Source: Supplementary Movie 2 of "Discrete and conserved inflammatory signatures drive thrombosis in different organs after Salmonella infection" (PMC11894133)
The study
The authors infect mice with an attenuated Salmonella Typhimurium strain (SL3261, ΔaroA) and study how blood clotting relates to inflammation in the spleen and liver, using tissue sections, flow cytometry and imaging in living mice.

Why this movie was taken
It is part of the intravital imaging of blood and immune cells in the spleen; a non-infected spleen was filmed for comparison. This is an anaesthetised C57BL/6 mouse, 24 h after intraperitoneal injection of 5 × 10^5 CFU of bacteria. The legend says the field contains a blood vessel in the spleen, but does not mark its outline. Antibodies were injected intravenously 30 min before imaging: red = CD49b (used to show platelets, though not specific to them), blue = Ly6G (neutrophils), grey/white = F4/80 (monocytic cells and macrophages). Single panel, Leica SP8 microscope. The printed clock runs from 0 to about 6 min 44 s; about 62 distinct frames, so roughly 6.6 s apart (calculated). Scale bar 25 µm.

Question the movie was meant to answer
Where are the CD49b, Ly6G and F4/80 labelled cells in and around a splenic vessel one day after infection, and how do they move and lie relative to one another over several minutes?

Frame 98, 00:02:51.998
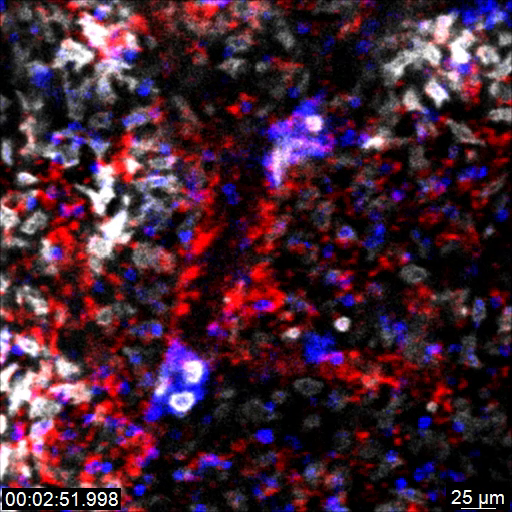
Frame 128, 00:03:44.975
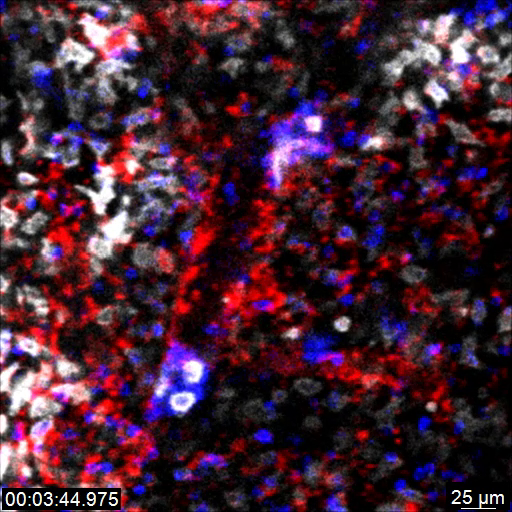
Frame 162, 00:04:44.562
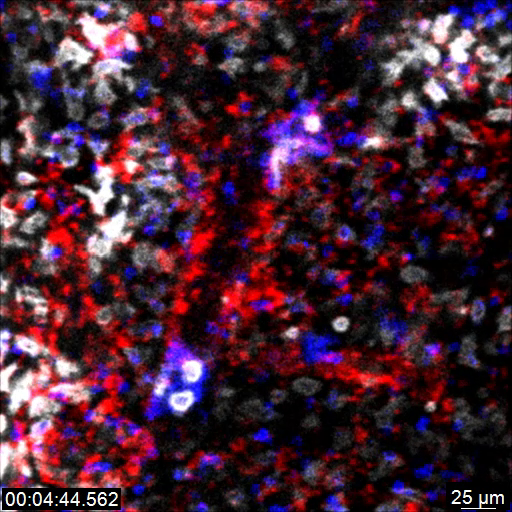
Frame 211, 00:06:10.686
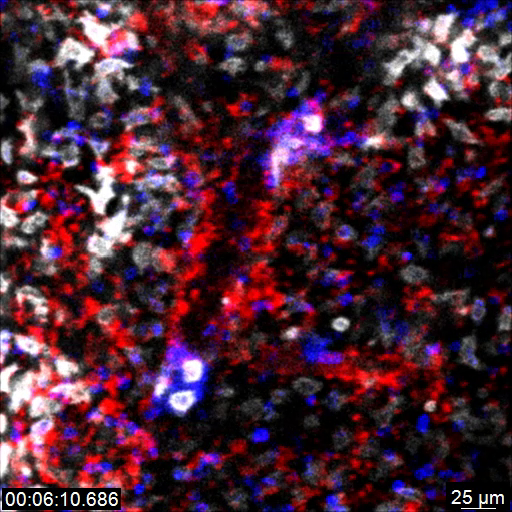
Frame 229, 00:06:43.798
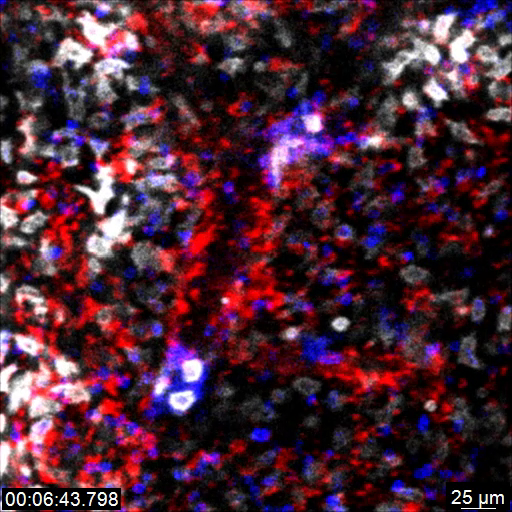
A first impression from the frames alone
A CD49b deposit starts against one macrophage, falters, then fills the gap toward the next. Seen: the kymograph shows faint CD49b in this gap from the start. A strong signal appears around 3:38 against one F4/80 cell, weakens, returns and then broadens toward the other F4/80 cell until the end, with another brief dip late on. The two F4/80 bands barely move. Inference: a one-sided, stop-start advance fits CD49b-positive material, possibly platelets, attaching to a macrophage surface, partly detaching and attaching again. A smooth depth drift would be expected to brighten the gap gradually. A CD49b-positive NK cell squeezing in is the main alternative. Known: CD49b is not platelet-specific.

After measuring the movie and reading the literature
Platelet-marker patch grows, flickering, between two spleen macrophages
In a living infected mouse spleen, one patch stained for a marker shared by platelets and natural killer cells brightened suddenly beside a macrophage-marker-positive cell, faded briefly, then partly joined a second patch by a neighbouring cell, but one optical plane cannot show whether anything attached there or simply moved into focus.

The spleen filters blood through open spaces lined by macrophages, so platelets constantly pass and lodge beside F4/80+ cells. Does one gap here show platelets attaching to a macrophage, detaching, and growing toward a neighbour?

The decisive tests cannot be run on this file: no platelet-specific marker, no z-stack. The runnable one, whether new red patches favour F4/80+ cells, came out against: 4 of 14 gained and 5 of 13 lost patches overlap the F4/80 zone by a quarter or more, and that zone covers 35% of the field.

The pixel event is real, n = 1. The lower patch, next to the tip of a dim F4/80+ cell, doubles within about 13 s (frames 121-132), falls back at 143, returns by 151, and dips again, less, at 184-188. It flickers more than other bright red sites (SD 14.7 against a 95th percentile of 9.4) and its dips are not shared with the field. Such dips occur in 2 of 14 gained patches here, 3 of 30 in Movie 3 and 0 of 5 in Movie 4: uncommon, not unique.

The description needs correcting. Half-rise moves outward from the dim cell, from frame 124 nearby to 158 at about 13 µm. But a separate focus is visible at the ring cell's rim by 154-158; the middle stays patchy and two peaks remain. This is two foci partly joining. The supplied kymograph crosses only the second focus's flank.

The cause is untested. For local arrival: abrupt onset, reversal, no F4/80 step. For focus change: the footprint was dimly red from the start, F4/80 around it rises with it (r = 0.83 overall, 0.30 frame to frame), and red patches are lost about as often as gained. This patch is the largest gain, but a larger loss occurs elsewhere, so the first reader picked the extreme of a shifting population. I put a small unstable platelet aggregate at about 45%, depth drift 35%, NK cells 15%.

Other movies do not settle it. The uninfected CD49b movie lasts about 16 s; GPIb movies show red area rising over an hour in uninfected and infected spleens.

The paper reports clusters of the three cell types and what appears to be this field as a still, with arrows elsewhere; supplementary legends retrieved show no intravital data. Reviewers raised the NK ambiguity. With the same antibody clone, aggregates are known to expand and slough off, and in liver to need neutrophils or Kupffer cells; LPS-treated rat spleens show aggregates close to macrophages. At most this is one ordinary, possible splenic example.

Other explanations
Depth drift or tissue creep bringing an existing CD49b+ structure into focus, about 35%. For: dim same-place footprint; local F4/80 similarity first-to-late 0.945, in the low part of the tile range (25th percentile 0.956); co-rise with F4/80 (part may be shared trend or bleed-through); similar gains and losses, while Ly6G patches show 10 gained, 35 lost. Against: abrupt step and reversal without an F4/80 step.
CD49b+ NK or NKT cell(s) entering the plane, about 15%. For: the lower focus is about 7 x 9 µm, cell-sized. Against: no rim, no translation, two irregular foci; PMC3176312 reports NK cells as larger and fainter than platelets.
Noise, whole-frame motion, saturation or bleed-through as the whole cause, about 5%: global F4/80 consecutive correlation never falls below 0.93; repeated frame copies were merged; saturation slight.

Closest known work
Nearest: PMC3176312 (passages opened). Same antibody clone HMα2, intravital; aggregates described as continually expanding and sloughing off; in LPS-treated liver platelets adhere to neutrophils and F4/80+ Kupffer cells, and depleting either strongly cuts aggregation. Left as new: only one possible example in a Salmonella-infected spleen, with two foci partly joining.
PMC6927931 (opened): LPS-treated rat spleen, large platelet aggregates close to CD169+ macrophages, fewer in red pulp; macrophage depletion reduces the marginal-zone ones but less so those in red pulp. Fixed tissue, no dynamics.
PMC11894133 (opened): source; clodronate makes spleen thrombi negligible.
PMC9755845 (passages opened): intravital spleen imaging with NK1.1, useful for the NK rival.
PMC6849780 (passages opened): review that cites PMC3176312.
PMC8564511 (search abstract only): Kupffer CLEC4F and destruction of desialylated platelets.

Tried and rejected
Single front filling the gap: partly holds only; a second focus forms at the ring cell. Whole-frame jitter as cause of the dips: no shared dips. Local F4/80 step at onset: none. Net field accumulation: bright-red area only 10.0 to 11.4%. Preference of gained red for F4/80+ cells: none, 4 of 14 gains vs 5 of 13 losses, and 16 of 30 vs 11 of 23 in Movie 3; pixel distance differs little (7.3 vs 8.5 px). Re-crossing of the half level as a stop-start measure: too common to be special (11 of 14 gains, 6 of 13 losses). Movies 7 and 8 (liver) not opened: a different organ, five-movie limit used.

